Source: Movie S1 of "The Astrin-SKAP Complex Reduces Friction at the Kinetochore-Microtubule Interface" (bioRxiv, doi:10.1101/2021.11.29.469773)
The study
The authors use live imaging, RNAi and laser ablation in human Rpe1 cells to ask what mechanical role the Astrin-SKAP complex, a microtubule-binding kinetochore complex, plays where kinetochores attach to spindle microtubules.

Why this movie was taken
It is the control for unperturbed metaphase, to be compared with a SKAP-depleted cell. Control cells received luciferase siRNA and were imaged 24 h after transfection; no ablation is done here. The cell expresses GFP-CenpA (kinetochores) and centrin1-GFP (centrioles, used to mark the spindle poles). Both are GFP and shown in grey, so colour does not separate them. Single panel, spinning disk confocal, one frame every 3 s, 85 frames, printed clock (min:s) from 00:00 to 04:12. Scale bar 10 µm.

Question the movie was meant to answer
How do kinetochores, and the two sisters of a pair, move over time in a control metaphase cell?

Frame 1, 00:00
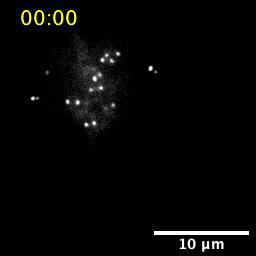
This human Rpe1 cell is in metaphase, with its chromosomes held between two spindle poles and the sisters not yet separated. Centrin1-GFP marks two centrioles at each pole, one brighter than the other, and the poles lie about 13 µm apart. Between them, GFP-CenpA marks the centromeric chromatin beneath each kinetochore. The faint haze around these spots is probably GFP-CenpA elsewhere on the chromosomes.

Each kinetochore binds a bundle of microtubules, unlabelled here, whose plus ends grow and shrink while still attached. In other work on mammalian cells, one sister moves poleward on shrinking microtubules while the other follows on growing ones, and the pair then reverses. The centromere between them acts as a spring, so sister spacing reports tension. Astrin-SKAP sits at this grip, and this control cell shows how kinetochores move when it is present.

Several sister pairs can be picked out, most lying roughly along the pole-to-pole axis, as expected for bioriented attachment. Spacing is about 0.7 to 1.2 µm, so pairs probably differ in stretch, though tilt out of the focal plane shortens some. Pairs sit up to about 2.5-3 µm either side of the spindle midpoint, which could reflect ongoing oscillation or a slanted plate. One faint spot near a pole remains unidentified.

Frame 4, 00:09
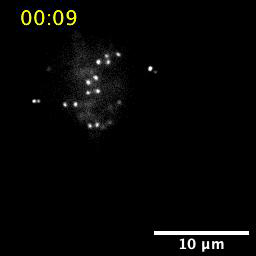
Sister pairs are moving along the spindle axis, each partly on its own schedule, as expected for metaphase oscillations. Four pairs shift 0.3-0.6 µm toward one pole and two shift similarly toward the other, while one at the plate's edge stays nearly still. The spindle turns slightly, but opposite movements within it rule out drift as the main cause.

Sisters travel together, so in each moving pair the leading kinetochore probably rides shrinking microtubules while its partner's bundle lengthens, both keeping their grip. One central pair shows this best: its leading sister covers about 0.8 µm and its trailing sister about 0.5 µm, so their spacing widens steadily from about 0.65 to 0.95 µm. This probably reflects the centromere stretching as the trailing side lags, although the trailing sister also brightens, so tilt into focus may contribute. Most other clear pairs keep nearly constant spacing, so movement and stretch need not change together. No reversal is visible yet.

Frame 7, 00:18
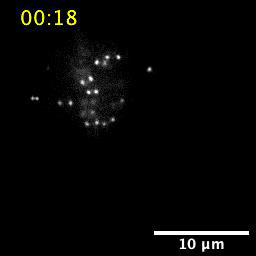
Sister pairs keep moving on separate schedules, and centromere stretch is now changing in opposite directions in different pairs. Two pairs, one central and one far off-centre, advance about 0.4 µm toward the pole whose two centrioles both remain in focus. Their spacing stays near 1 µm, so microtubule loss at the leading sister is probably matched by growth at the trailing one. The off-centre pair now sits about 3.3 µm from the spindle midpoint and has not turned back.

In another central pair the sisters draw together, from about 1.0 to 0.8 µm, mainly as one moves inward. Both stay sharp, which favours real centromere relaxation over tilt. This would fit a leading sister switching to growth before its partner responds, but the pair has not clearly reversed. At the plate's edge, a pair instead widens from about 0.8 to 1.0 µm, its sisters moving apart. The poles remain about 13 µm apart, so spindle lengthening does not explain these differences.

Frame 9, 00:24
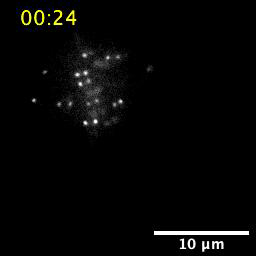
The metaphase cell keeps its bioriented pairs under varied centromere stretch, but a different layer of the plate is now in view. Between 00:21 and 00:24, one centriole vanishes at one pole, the other pole dims, and several pairs fade as others sharpen. So sudden and widespread a change is probably a focal shift, not chromosome movement.

Three pairs can still be followed. The far off-centre pair holds about 3.3 µm from the spindle midpoint with sisters 1.1-1.2 µm apart, and two others near the plate's edges also stay near 1.1 µm with little net movement. Stretch without much travel fits both sisters being pulled while their microtubule ends roughly balance. A pair nearer the opposite pole comes into focus only about 0.7 µm apart, though it may be tilted.

The narrowing central pair reached about 0.7 µm before leaving focus, so its possible reversal remains untested. The unidentified spot near a pole is brighter but shows no clear sister.

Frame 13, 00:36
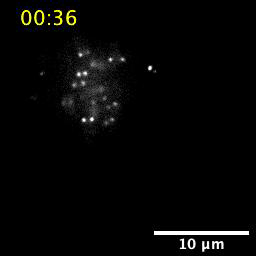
Neighbouring sister pairs are moving independently, so direction is probably set at each pair's own microtubule ends. Two central pairs lie little more than 1 µm apart: one travels about 0.6-0.8 µm poleward at near-constant spacing, while the other stays in place and relaxes from about 0.9 to 0.7 µm.

On the opposite side, two pairs move in opposite directions. One goes about 0.7 µm back toward the equator. In the other, already far from the equator, the pole-facing sister advances about 0.35 µm by 00:33 while its partner hardly follows, and spacing widens from about 1.1 to nearly 1.4 µm before easing to 1.3 µm. Probably the trailing bundle has barely begun to lengthen while the leading one shrinks, yet both keep their grip.

The far off-centre pair shows the first hint of reversal: from 00:27 its pole-facing sister retreats about 0.4 µm while its partner retreats about half as far, narrowing spacing from about 1.1-1.2 to 0.85 µm. A leading sister switching to growth first would do this, the commoner order in HeLa cells (54% of switches, against 35% trailing-first; PMC4764575). However, the pair blurs as focus shifts, so tilt may contribute. The sharp edge pair's narrowing to about 0.85 µm, mostly after 00:30, is firmer evidence of relaxation.

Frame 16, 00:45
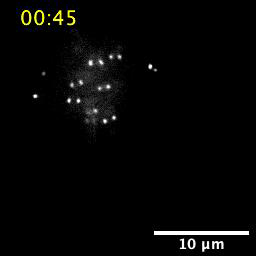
The far off-centre pair has reversed, so the hint at 00:36 now looks like a real change of direction. Both its sisters have moved about 0.7 µm back toward the equator, and they come into sharp focus about 1.0 µm apart. The sister that had trailed now leads, so its microtubules are probably shrinking while its partner's lengthen. The centromere seems to relax at the turn and stretch again afterwards.

Near the opposite pole, the most stretched pair may be starting the same sequence. Its pole-facing sister retreats about 0.3 µm while its partner stays put, and spacing falls steadily from about 1.3 to 0.9 µm. Both sisters stay distinct, so this supports the leading sister switching first. The relaxed central pair instead widens to about 0.9 µm by 00:42 as its inner sister moves equatorward, while its neighbour keeps creeping poleward.

Between 00:42 and 00:45 focus jumps again, so the pairs that vanish or appear then are not evidence of movement.

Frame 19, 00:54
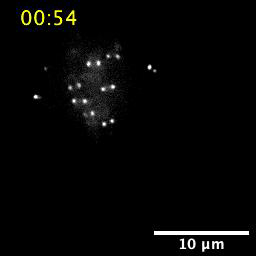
The far off-centre pair's reversal has become sustained travel: it moves another 0.6 µm toward the equator in 9 s, far more than the poles shift. Its equator-facing sister leads, covering about 0.7 µm against 0.5 µm, and spacing grows from 1.0 to 1.1 µm. The new leader's shrinking microtubules are therefore probably pulling through the centromere, while the trailing bundle grows slightly more slowly without letting go. Its closest neighbour creeps about 0.2 µm the other way, which again argues for control at each pair.

The pair nearest the opposite pole probably follows the same sequence. Spacing dips to about 0.8 µm, then recovers to 1.0 µm as its equator-facing sister moves inward, although the shift is small and the pair dims.

A central pair instead moves 0.4 µm poleward, widening slightly, while the lower edge pair relaxes to about 0.9 µm. A partner centriole is probably reappearing beside the bright one, so the separate faint spot near that pole is probably not a centriole of the pair.

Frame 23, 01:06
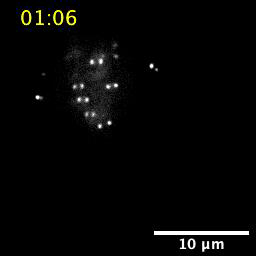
Several sister pairs are losing tension because the sister that had been leading gives way first. With pole movement subtracted, the off-centre pair that reversed earlier keeps moving until about 01:00; then its equator-facing leader backs up about 0.2 µm while the pole-facing sister still follows, and spacing falls from about 1.15 to 0.85 µm. The leader's microtubules have probably begun growing while its partner's have not yet started shrinking. A central pair nearer the opposite pole slows similarly, dropping from about 1.1 to 0.85 µm as its trailing sister catches up. Both pairs stay sharp, favouring relaxation over tilt, but neither has clearly turned.

The off-centre pair's close neighbour is further along. Its poleward leader retreats first, taking spacing from about 1.0 to 0.7 µm by 01:03, and both sisters then start back toward the equator, so its long poleward run has ended.

The lower edge pair does the opposite: it moves about 0.7 µm toward and just across the midplane, its leader covering slightly more ground than its partner, so spacing grows from about 0.9 to 1.1 µm. Stretch thus returns with movement here. The poles stay about 12.4 µm apart, so spindle shortening does not explain the relaxation. The unidentified spot drifts about 0.6 µm closer to its pole.

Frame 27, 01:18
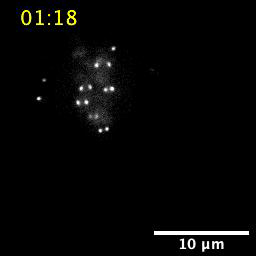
The plate's pairs are at different stages of the same cycle. An upper central pair is in strong poleward travel: with pole movement subtracted, its leading sister covers about 0.75 µm and its trailing sister 0.4 µm, so spacing rises steadily from about 0.95 to 1.3 µm. The trailing attachment probably resists like a brake, lengthening under load without letting go.

The lower edge pair instead narrows from about 1.1 to 0.7 µm. Its trailing sister keeps coming, about 0.3 µm, while the leader slows and backs up only after 01:15, by about 0.2 µm. Most of this tension is therefore lost because the leading microtubules stall, with little active retreat; both sisters stay sharp.

A pair facing the pole that fades from focus, the one whose leader was slowing, completes its turn: its pole-facing sister retreats first, narrowing the pair to about 0.65 µm, then both move equatorward, 0.3-0.4 µm in all.

Across the plate, two close neighbours diverge again, one moving about 0.75 µm equatorward while the other inches poleward. The unidentified spot nears its pole by another 0.5 µm, still without a sister, so it could be centrin-containing material.

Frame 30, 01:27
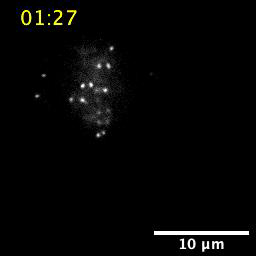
Tension is rising in pairs that are on the move and falling in the one that stalls. The pair closest to the in-focus pole has turned its slow creep into clear poleward travel: with spindle movement subtracted, its leading sister covers about 0.5 µm and its trailing sister only 0.2 µm, so spacing climbs steadily from about 0.9 to 1.2 µm. Its near neighbour edges slightly the other way at nearly constant spacing.

The pair that recently turned near the opposite pole keeps moving equatorward, at more than 4 µm/min. Its new leader covers about 0.8 µm and its partner 0.65 µm, probably restretching the centromere from about 0.7 to 0.9 µm, although the leader blurs.

The most stretched pair peaks near 1.4 µm, then relaxes to about 1.0 µm, mostly after 01:24. The sister that had led stalls, then backs up about 0.25 µm while its partner still follows, as expected if the leader's microtubules switch to growth first. The pair has not yet reversed.

The spindle turns about 4° with pole separation nearly unchanged, though one pole is partly out of focus. The unidentified spot no longer approaches its pole.

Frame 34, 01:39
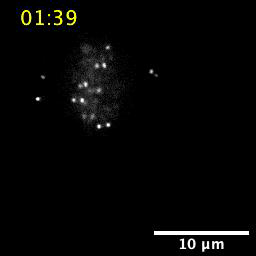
The pair that had been most stretched completes its reversal in two steps, as expected if its sisters switch one after the other. Its former leader retreats about 0.2 µm by 01:33 while the partner stays put, and spacing falls from about 1.0 to 0.7 µm. Both sisters then travel together toward the opposite pole. The first bundle probably switched to growth, releasing tension, before its partner's began shrinking.

The pair nearest the bright centriole starts the same sequence after 01:33: its poleward leader backs up about 0.2 µm, relaxing the centromere from 1.1 to 0.85 µm. Its neighbour turns poleward and narrows to about 0.55 µm, though one sister dims, so tilt may contribute. Another central pair keeps moving, about 0.6 µm, at nearly constant spacing.

The lower edge pair instead stretches from about 0.6 to 0.9 µm, mainly as one sister moves poleward. It also shifts about 0.8 µm toward the spindle axis, which plus-end dynamics alone would not explain; chromosome repositioning or spindle rolling might.

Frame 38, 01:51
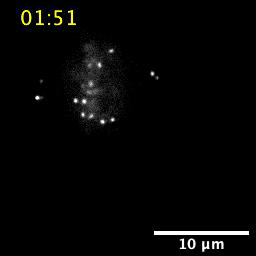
The upper central pair, which turned by 01:39, now shows tension rebuilding after a reversal. It travels steadily about 0.7 µm to near the spindle midplane, its new leading sister covering 0.8 µm and the trailing one 0.55 µm, so spacing climbs from 0.8 to 1.05 µm. The leader's shrinking microtubules probably pull through the centromere while the trailing grip yields slowly.

The pair nearest the bright centriole hesitates, dipping to 0.8 µm, then edges about 0.2 µm equatorward and returns to 0.9 µm, as expected early in a turn. Its neighbour's poleward move was brief: after 01:42 its inner sister moves 0.5 µm equatorward, though its partner is faint.

The lower edge pair starts travelling after 01:45, about 0.6 µm, and again shifts about 0.45 µm toward the spindle axis. It stays sharp and its neighbour barely moves, favouring local chromosome repositioning over spindle rolling.

The unidentified spot resumes approaching its pole, by 0.6 µm, while a partner reappears beside the bright centriole, supporting its being something other than a centriole.

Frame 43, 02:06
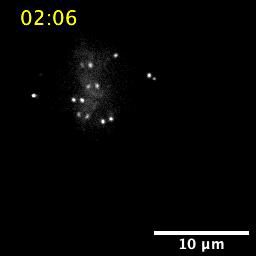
Two sister pairs cross the spindle midplane in opposite directions. The central pair runs steadily about 0.9 µm toward the pole with both centrioles in focus, while the upper pair moves about 0.55 µm the other way. The central pair averages nearly 4 µm/min yet stays about 0.95 µm apart, so growth of the trailing microtubules probably keeps pace with shrinkage at the leading sister. Fast travel therefore need not mean high stretch. The upper pair instead relaxes from about 1.05 to 0.9 µm as its leader lags, although that sister dims, so tilt may contribute.

The lower edge pair gives a cleaner slowdown: it travels at about 1.1 µm spacing until 02:00, then its leader backs up about 0.15 µm while its partner nearly stops, and spacing drops to 0.9 µm. This again fits the leading bundle switching to growth first. Its shift toward the spindle axis has stopped.

The pair nearest the bright centriole creeps just 0.2 µm equatorward at constant spacing. The unidentified spot fades and retreats about 0.5 µm from its pole, weakening the impression of steady poleward transport.

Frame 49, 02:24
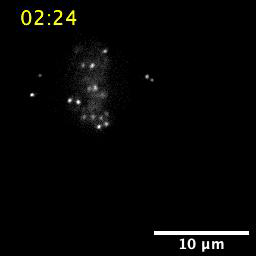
Two well-focused pairs show leader-first switching within seconds of each other while moving toward opposite poles. With pole movement subtracted, the pair nearest the bright centriole turns poleward: its leader covers about 0.45 µm and its partner 0.2 µm, stretching the centromere from 0.9 to 1.15 µm by 02:18. The leader then backs up about 0.25 µm while its partner barely moves, and spacing returns to 0.9 µm. The central pair slows by 02:15, then its leader also retreats about 0.25 µm, leaving the sisters only 0.65 µm apart. In both, the leading bundle has probably begun growing while its partner's has not yet started shrinking.

The upper pair has gone further. After narrowing to about 0.8 µm it reverses, and its new leader restretches it to nearly 1.0 µm, although its trailing sister is dim. Below, a pair travels about 0.8 µm equatorward, mostly after 02:18.

The outermost lower pair drifts about 0.5 µm away from the spindle axis, probably chromosome repositioning. The unidentified spot rebrightens, comes within about 1.7 µm of its pole by 02:18 and then backs away to 2.2 µm, so it wanders both ways.

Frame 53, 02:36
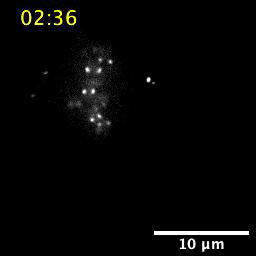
The central pair completes its turn while the upper pair builds tension in the opposite direction, so their starting leader-first readings hold. By 02:33, with the poles almost still, the central pair's former trailing sister leads about 0.5 µm toward the bright centriole while its partner follows 0.3 µm. The centromere recoils from about 0.65 µm spacing to 0.9 µm, as expected once the second bundle starts shrinking.

The upper pair crosses the midplane the other way: its leader covers about 0.45 µm and its trailing sister 0.2 µm by 02:33. Spacing climbs steadily from 1.0 to 1.2 µm and is nearly 1.3 µm when both sisters sharpen at 02:36, supporting true stretch. The trailing grip probably yields slowly under load.

The pair nearest the bright centriole stalls at 0.75-0.8 µm, relaxed but not clearly reversed. A lower pair moves about 0.4 µm equatorward by 02:30 at constant spacing, before neighbours obscure it.

A focus jump at 02:36 swaps which pairs are sharp. The unidentified spot reappears about 0.5 µm farther from its pole, again weakening steady poleward transport.

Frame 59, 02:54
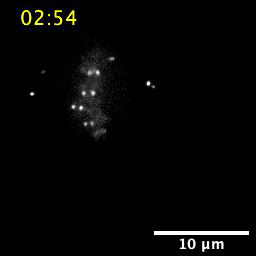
Leader-first switching appears again in the upper pair, now at high stretch. With pole movement subtracted, both sisters continue about 0.25 µm toward the pole with both centrioles in focus, staying nearly 1.25 µm apart until 02:45. The leader then backs up about 0.4 µm while its partner stops, relaxing the centromere to about 0.9 µm by 02:51, while both sisters are still sharp. The leader's bundle has probably begun growing; the partner has not yet pulled the pair back.

The central pair's return trip ends quickly. Its leader stalls while the trailing sister closes in to about 0.7 µm by 02:48, then moves back, mostly after 02:51, restoring about 1.0 µm. That sister's microtubules may be shrinking again.

A lower pair travels about 0.6 µm toward the opposite pole by 02:48, at near-constant spacing, and its sisters rotate into line with the spindle, as opposing pulls would favour. The pair nearest that pole creeps about 0.3 µm equatorward. The unidentified spot shows no clear approach.

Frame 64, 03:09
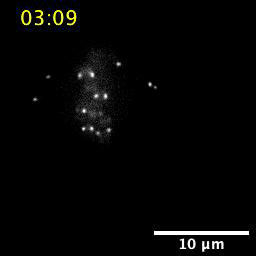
Three sister pairs now travel or stretch with very different responses between the sisters. The central pair's return toward the pole with both centrioles in focus is confirmed: it runs about 1.0 µm across the spindle midplane, near 4 µm/min, while staying about 1.0 µm apart. Its trailing bundle probably grows as fast as the leader's shrinks.

The upper pair completes its reversal and crosses the midplane the other way. With pole movement subtracted, its new leader covers about 1.15 µm and its partner 0.7 µm, so spacing climbs from 0.9 to 1.3 µm. The trailing grip slips or lengthens more slowly here, yet holds.

The pair nearest the bright centriole breaks the leader-first order. It had been creeping equatorward, but its trailing, outer sister turns first, moving about 0.55 µm poleward while the inner one stays nearly still, so spacing widens from 0.8 to 1.4 µm by 03:06. Trailing-first switches overstretch the centromere in HeLa cells too (PMC4764575). The inner bundle has probably not begun growing. The outer sister then fades abruptly, so what follows is unclear.

A lower pair stays relaxed near 0.7 µm until 03:03, then starts a run of about 0.5 µm toward the bright centriole, widening to about 0.85 µm.

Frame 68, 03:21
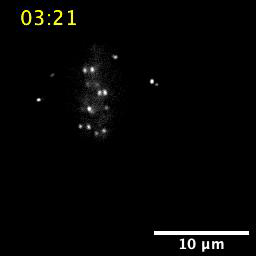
Two pairs that were travelling toward opposite poles now lose tension almost together, and their leaders give way first despite very different starting stretch. With pole movement subtracted, the upper pair's leader backs up about 0.35 µm, mostly after 03:12, while its trailing sister keeps following, so spacing falls from 1.3 to 0.8 µm. The central pair's leader also retreats about 0.3 µm while its partner barely advances, leaving the sisters about 0.6 µm apart from 1.0 µm. All four sisters stay distinct, favouring real relaxation. The leading bundles have probably begun growing, but neither pair has turned as a whole, so switching apparently need not await one fixed level of stretch.

A lower pair instead travels about 0.7 µm toward the bright centriole, over 3 µm/min, at nearly constant 0.85-0.9 µm spacing. Its outer neighbour moves the same way and relaxes from about 1.2 to 0.8 µm as the trailing sister catches up, though one sister dims. Near the bright centriole, the inner sister of the overstretched pair shifts about 0.2 µm equatorward and does not follow the outer sister poleward; its partner is too faint to judge stretch.

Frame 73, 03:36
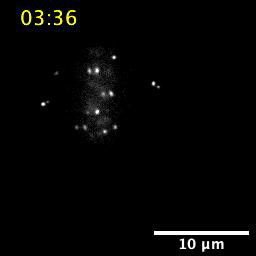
Low tension does not commit a pair to reversing. The upper and central pairs, which relaxed together, both stall with pole movement subtracted, so each pair's opposing microtubule bundles probably come close to balance. The upper pair shifts little more than 0.1 µm until 03:33, at 0.7-0.8 µm spacing, and only then do both sisters begin to edge back, opposite to their earlier run. The central pair holds at about 0.6 µm until 03:30; then its former leader moves about 0.35 µm back toward the pole opposite the bright centriole, mostly after 03:33, while its partner follows by less, restoring about 0.8 µm. The leader's bundle has probably resumed shrinking, making its retreat an interruption rather than a turn, although the partner dims.

A lower pair instead travels steadily, about 0.7 µm toward the bright centriole at nearly 0.9 µm spacing, so growth and shrinkage appear matched. The pair nearest that centriole moves equatorward: its inner sister covers about 0.5 µm, its faint partner less. The outermost lower pair cannot be followed through a focus change. A second centriole comes back into view beside the bright one, so this pole is shifting in depth. The unidentified spot lies about 0.5 µm farther from its pole.

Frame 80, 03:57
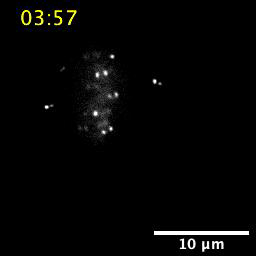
The control cell is still in metaphase, and its pairs reach low tension by different routes. The central pair confirms that its earlier retreat was an interruption: with pole movement subtracted, both sisters travel about 0.5 µm farther from the bright-centriole pole by 03:51. Its leader then backs up about 0.3 µm, while its partner retreats less, dropping spacing from about 0.9 to 0.7 µm, as expected if the leading bundle switches to growth first.

The upper pair ends its stall and completes its turn, recrossing the midplane at about 0.75 µm spacing. Its spacing rises to about 0.9 µm only after 03:51, so motion resumes before stretch builds.

In the outermost lower pair, if these spots are sisters, the trailing one holds until spacing nears 1.4 µm at 03:42, then moves about 0.4 µm toward its partner by 03:48 without the leader retreating. Its attachment probably yielded under load, by fast growth or slippage, while holding on.

Near the bright centriole, the one clear sister reverses and moves about 0.55 µm poleward. The other lower pair ends its run about 2.6 µm from the midplane, though it fades. The unidentified spot lies 0.9 µm farther from its pole and now looks elongated, so it may be two close objects.

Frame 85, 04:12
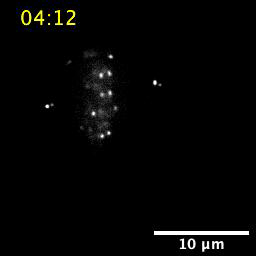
The last 15 s confirm that the central pair's slowdown was a true turn. With pole movement subtracted, it travels steadily about 0.7 µm toward the bright centriole. Its new leader covers about 0.8 µm and its trailing sister 0.65 µm, but spacing stays near 0.75 µm until about 04:03, then rises to about 0.85 µm. As in the upper pair's turn, motion returns before tension rebuilds, probably because the trailing bundle at first grows nearly as fast as the leader's shrinks.

The upper pair moves about 0.3 µm the other way, mostly by 04:03, holding about 0.9 µm spacing. The outermost lower pair shifts about 0.3 µm toward the bright centriole and 0.35 µm outward, probably chromosome repositioning.

The unidentified spot steadily retreats another 0.8 µm from its pole, arguing against persistent poleward transport.

No anaphase begins: through the end, the control cell's sisters stay paired, and pairs still reverse on separate schedules without visibly losing attachment. The poles now lie about 11.6 µm apart, more than 1 µm closer than at the start, so the spindle is certainly not elongating, though a tilted pole could account for some of the change.

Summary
This Rpe1 cell stays in metaphase throughout. Sister kinetochores, marked by GFP-CenpA, are held between opposite poles by unlabelled microtubule bundles that probably grow and shrink while attached. The centromere acts as a spring, so sister spacing (about 0.6-1.4 µm, tilt aside) reports tension. Pairs keep their own schedules, even close neighbours (00:36).

One far off-centre pair turns between 00:36 and 00:54. The upper pair then gives the clearest rhythm, reversing near 01:24, 02:12, 02:45 and 03:12. In many turns the leading sister backs up first, spacing falls, then its partner pulls the pair the other way (01:27-01:39, 02:15-02:33). Spacing often grows during the new run, as in the upper pair (02:54-03:09), but sometimes motion returns before stretch (03:57-04:12). Relaxation does not always bring reversal: the central pair resumes its original direction (03:36-03:51).

By 04:12 no anaphase has begun. The poles go from about 12.8 µm apart at 00:00 to 11.6 µm at the end.

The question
Partly, though the basic behaviour is clear. Sisters move back and forth along the spindle together, at up to about 4-4.5 µm/min, and each pair turns independently. During runs in the trackable pairs, leaders average about 3.0 and trailing sisters about 2.6 µm/min. The leader usually gives way first, best seen in sharp pairs at 02:15-02:33 and 02:45-03:09. The trailing sister sometimes keeps pace at constant spacing (02:06, 03:09) and sometimes lags, stretching the centromere to about 1.3-1.4 µm (01:18, 03:09). Exceptions include a trailing sister that turns first and overstretches the centromere to 1.4 µm (02:54-03:06), and one that catches up without a leader retreat (03:48).

Focus jumps (00:24, 00:45, 02:36) break tracks and tilt can mimic relaxation. Microtubules are unlabelled, so growth, shrinkage and slippage are inferred. One control cell cannot show what Astrin-SKAP contributes.

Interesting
1. Stretch alone does not decide a turn. At 03:12-03:21 two leaders back up from different spacings, 1.3 and 1.0 µm; the upper pair later reverses, the central one resumes. In HeLa cells, switching by either sister likewise argued against a simple tension threshold (PMC4764575). Moderately sure. Test: 3D tracking of many pairs with a growing-end marker such as EB3.

2. The spindle may shorten during metaphase. Pole separation falls about 1.2 µm, partly before 01:20 and partly after 03:10. The plate does not clearly tighten with it: several bright pairs end within about 1 µm of the midplane, but a dimmer lower pair runs out to about 2.6 µm by 03:51. A second centriole comes into view beside the bright one in the later phase, so pole tilt could explain part of the change. Low confidence. Test: 3D imaging of both poles and all kinetochores through to anaphase.

3. An unpaired spot starts about 3 µm from one pole, wanders between about 1.7 and 3.8 µm, then recedes after about 03:00 to end about 5 µm away. It looks elongated from about 03:40, so it may be two close objects. It could be centrin-containing material or a mispositioned kinetochore; it lacks persistent poleward transport. Identity is uncertain. Test: separate colours for CenpA and centrin1, plus a pericentriolar marker.

